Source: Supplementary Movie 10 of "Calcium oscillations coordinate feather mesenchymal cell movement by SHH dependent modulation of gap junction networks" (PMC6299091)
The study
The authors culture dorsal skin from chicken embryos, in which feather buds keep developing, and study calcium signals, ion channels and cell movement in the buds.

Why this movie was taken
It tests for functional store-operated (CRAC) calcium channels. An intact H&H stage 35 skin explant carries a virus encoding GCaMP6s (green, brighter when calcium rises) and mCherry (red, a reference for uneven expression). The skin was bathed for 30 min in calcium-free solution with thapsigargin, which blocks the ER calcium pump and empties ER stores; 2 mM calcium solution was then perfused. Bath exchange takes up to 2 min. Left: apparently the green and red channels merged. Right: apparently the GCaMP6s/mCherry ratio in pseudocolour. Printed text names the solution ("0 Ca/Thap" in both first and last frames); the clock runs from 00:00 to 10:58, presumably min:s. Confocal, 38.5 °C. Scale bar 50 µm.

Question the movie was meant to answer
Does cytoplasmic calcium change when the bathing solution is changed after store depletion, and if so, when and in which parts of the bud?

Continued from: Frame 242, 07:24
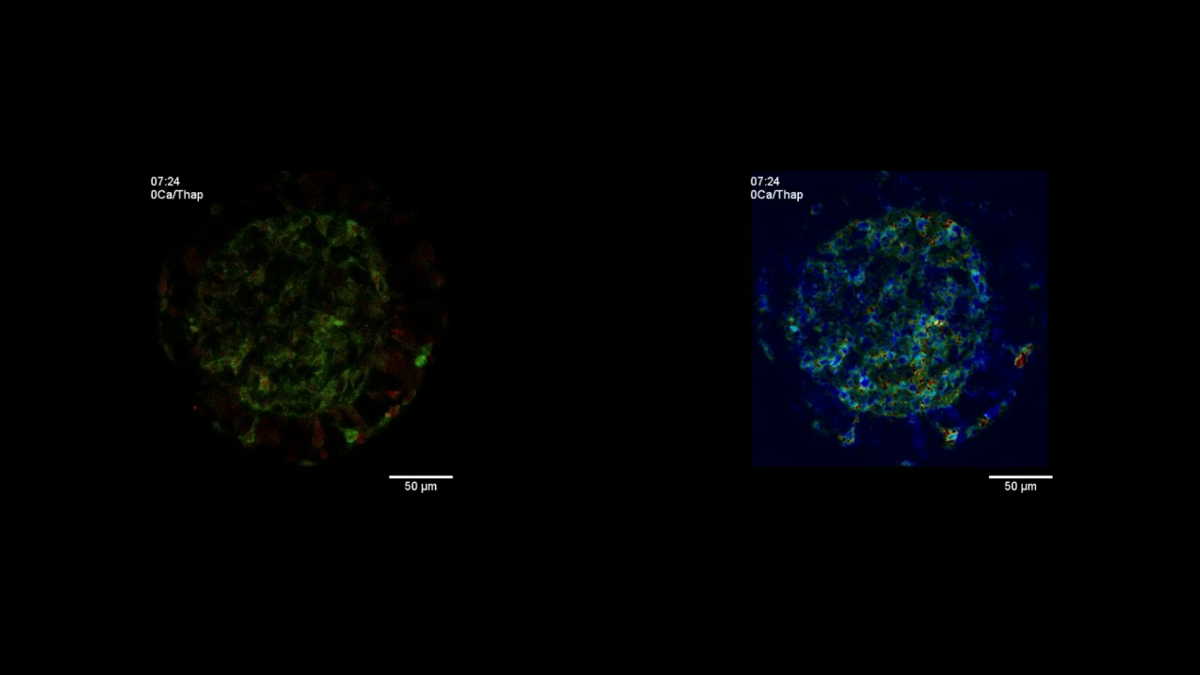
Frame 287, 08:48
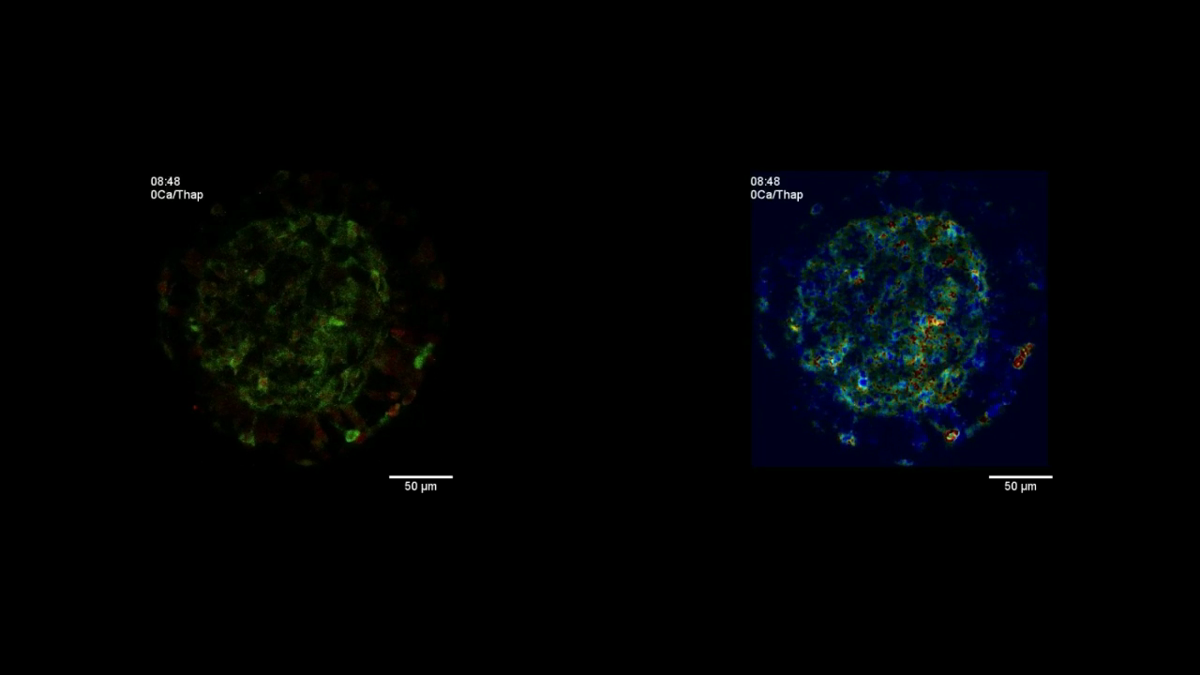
The bud's core cells have moved from a climb to a high plateau, and the lagging side is just starting to come down. The mesh of raised calcium still thickens a little until about 07:52, then holds to about 08:30. At 08:48 the leading side still keeps the highest ratios with little change, while GCaMP6s on the lagging side has slipped about 9% below its peak and its mesh thins. The ring has peaked as well, most of its cells at roughly a quarter of the core's ratio. At the plateau export has probably caught up with entry, since pumps in other cells speed up as calcium rises and CRAC channels partly inactivate.

The lagging side's first slip comes about 1.5 min after the return to calcium-free solution, as expected if washout is now lowering entry. It is still small: mCherry also dims by a few per cent, so the ratio there falls only about 7%. The same dimming means the latest top-of-scale specks on the leading side may overstate calcium. The leading marginal cell holds its plateau. The third marginal cell looks weaker, but its outline and mCherry also change and its ratio does not, so a focus shift is likely.

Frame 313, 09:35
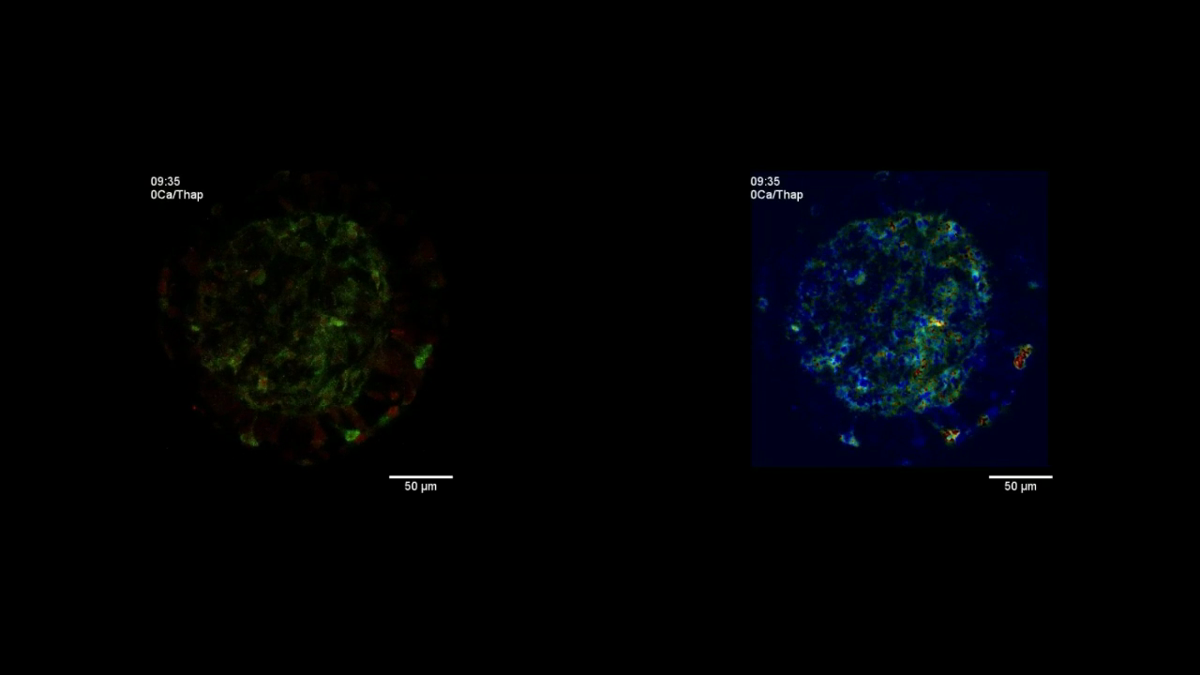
The bud's core cells are now clearing their calcium on both sides, about 2.5 min after the return to calcium-free solution. The lagging side keeps dropping, and from about 09:00 the leading side follows, losing most of its top-of-scale specks while staying raised. Since 08:48 GCaMP6s has fallen by nearly 30% on the lagging side and about 20% on the leading side, while mCherry dims by only 6 to 7%, so the fall is real, though bleaching could add a little. The ring is falling too, by proportionally more than the core.

This is the lagged fall predicted if outside calcium sustained the rise, and it counts against a self-sustaining internal release. As calcium washes out, entry through open channels should drop below export. With SERCA blocked, plasma-membrane pumps probably do most of the clearing, which fits the slow decline. It does not identify the channel as CRAC.

The two strongest marginal cells remain high, with GCaMP6s down by only about a tenth. Slower washout is an unlikely reason if they face the bath; weaker export, or a sensor close to saturation, are possible.

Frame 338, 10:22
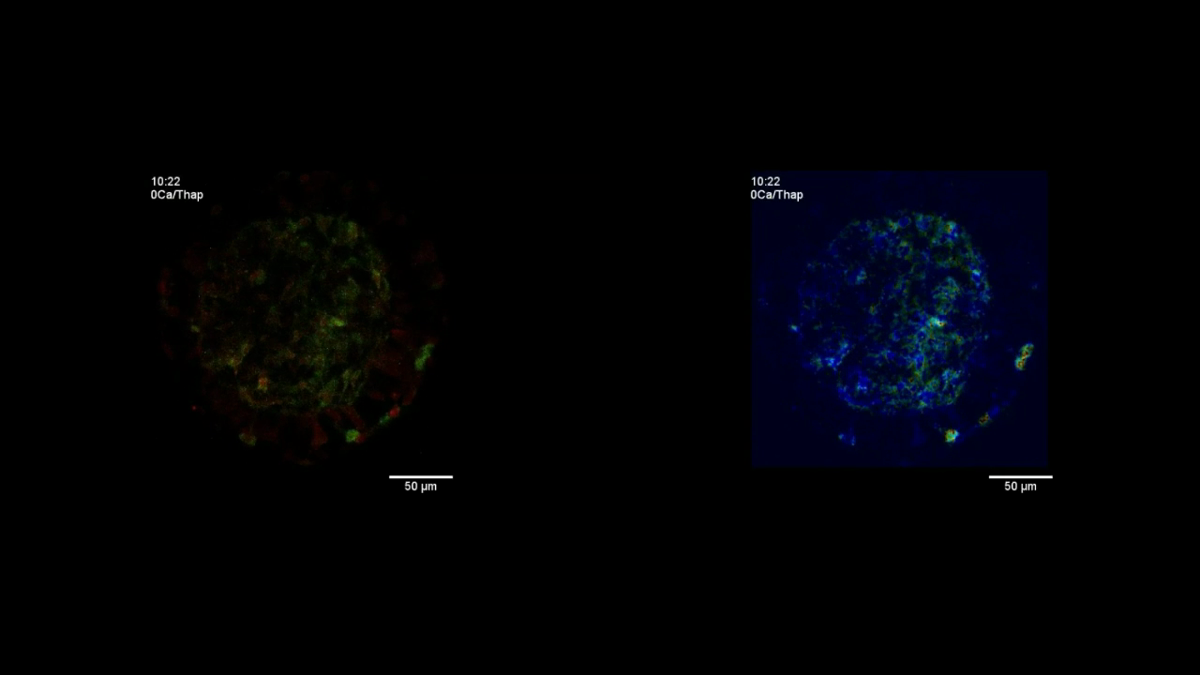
The bud's cells keep clearing calcium, about 3 min 20 s after the return to calcium-free solution. The lagging side of the core drops to about a third of its GCaMP6s rise and shows only a few raised cells in the ratio, while the leading side loses nearly all its top-of-scale specks but keeps about half of its rise. Since 09:35 GCaMP6s has fallen about 30 to 40% while mCherry dims only 5 to 7%, so bleaching or focus drift is an unlikely main cause. The fall is gradual and patchy, and slower than the rise: it is still incomplete more than 1.5 min after it began on the lagging side, whereas the rise filled the core in about 80 s.

The two strongest marginal cells now clearly fall too, by a quarter to a third in GCaMP6s since 09:35. Their late start may reflect weaker export, or a sensor near saturation that hid the first part of the decline. The weaker third one falls faster, to less than half of its peak.

The side that rose first is emptying last. If calcium access alone set the asymmetry, that side should probably wash out early too, so its cells may instead have more entry or weaker export. A peak ratio only about a tenth higher seems too small to explain this alone, unless the sensor was saturating there.

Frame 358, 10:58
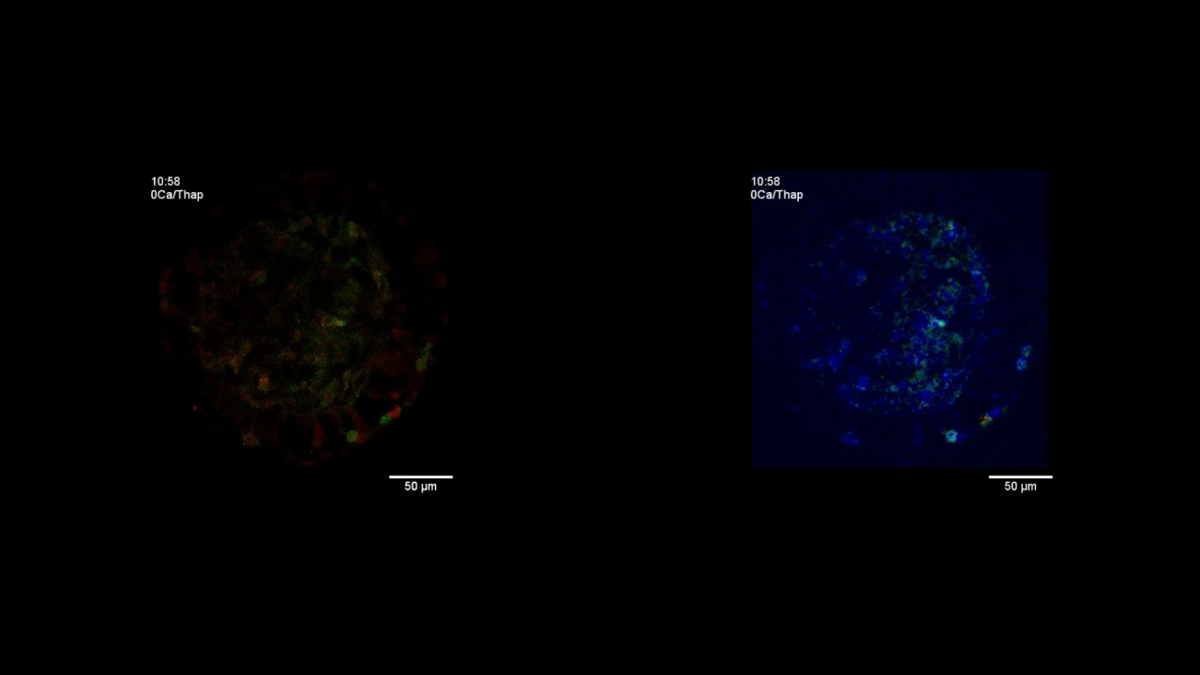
The bud's core cells are still clearing calcium as the movie ends, almost 4 min after the return to calcium-free solution. The lagging side keeps about a fifth of its GCaMP6s rise, and the leading side over a third, thinning to a sparse, mostly low-ratio mesh around one persistent central patch. GCaMP6s dims while mCherry largely persists in the ring and marginal cells. The elongated marginal cell beside the leading side falls from the middle of the ratio scale to low values within 36 s, its GCaMP6s nearly halving, and the second marginal cell declines more slowly. A small neighbouring spot stays high, so recovery is uneven, perhaps because export or residual entry differs between cells.

Overall, core calcium rose after external calcium returned and fell after its removal, each with a lag. With SERCA presumably blocked, that supports store-operated entry, probably through CRAC channels, mainly in the core. This movie has no channel blocker, but in the authors' companion movie the CRAC blocker BTP2 leaves a similar bud with only a weak, patchy rise, which strengthens the case. The need for store depletion is untested here, since no undepleted bud is shown.

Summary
Feather bud cells keep cytoplasmic calcium low by pumping it into the ER and out across the plasma membrane. With thapsigargin blocking the ER pump, emptied stores should open CRAC channels, as in other cells. In calcium-free solution, the bud stayed quiet from 00:00. The bath switched to 2 mM calcium at about 02:00, yet no response appeared until about 06:01. Scattered cells rose first. By 06:48 the response filled much of the core, led by one side. The surrounding ring rose later and far more weakly. Calcium-free solution returned between 07:02 and 07:05, but the core climbed until about 07:52 and held a plateau to about 08:30, probably because residual external calcium still fed entry while export caught up. The lagging side then began to clear, the leading side followed from about 09:00, and at 10:58 they still kept about a fifth and over a third of their GCaMP6s rise. Marginal cells rose strongly, and the two strongest fell late. The core behaved as if calcium entered from outside faster than pumps could export it, until washout reversed the balance.

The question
Yes: cytoplasmic calcium rose about 4 min after calcium was restored and began falling about 1.5 to 2 min after it was removed. The rise was mainly in the bud core, probably mesenchyme, plus a few marginal cells; most ring cells reached only about a quarter of the core's ratio. Frames 00:00 and 04:07 show the low baseline, 06:48 the rise, 08:48 the end of the plateau and 10:58 the partial recovery. The movie answers when and where clearly for this one bud and focal plane. Alone it supports functional CRAC channels only partly, since it has no blocker or undepleted control. The authors' companion movie fills one gap: with the CRAC blocker BTP2, about 1% of the ratio field rose clearly, against about 30% here. That makes CRAC channels the likeliest route, though it is one bud each and store dependence is still inferred.

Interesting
First, the core responds strongly while most of the ring responds weakly and late. The core may have more Orai/STIM or weaker export, or calcium may reach it more easily; scattered light may add to the ring's small signal. The authors' KCl movie shows the same core rising inside a quiet ring, and they call that response mesenchymal, so I am fairly confident of the tissues, less of the cause. Orai/STIM staining and repeating the test on separated epithelium and mesenchyme would help.

Second, the side that rose first emptied last. This could reflect regional differences in entry or export, perhaps along the bud's axis, since the authors report KCl-induced entry in posterior mesenchyme of younger buds. Its peak ratio was only about a tenth higher, probably too little to explain the delay unless the sensor saturated. My confidence is moderate. Recording several buds of known orientation, with a diffusible dye tracking bath access, would test it.

Third, the core stayed silent for about 4 min, then recruited within about 80 s. Bath exchange alone seems too quick, as the bud in the KCl movie began responding about 1 min after its solution change. Calcium may accumulate slowly between the cells, entry may have to exceed export capacity, or neighbouring cells may be coupled; nonlinear GCaMP6s reporting could sharpen the onset. The authors report that gap junction blockers reduce the KCl response, so coupling is plausible here. My confidence is low. Stepped calcium concentrations, a gap junction blocker and plasma-membrane pump inhibition in this protocol could separate these.

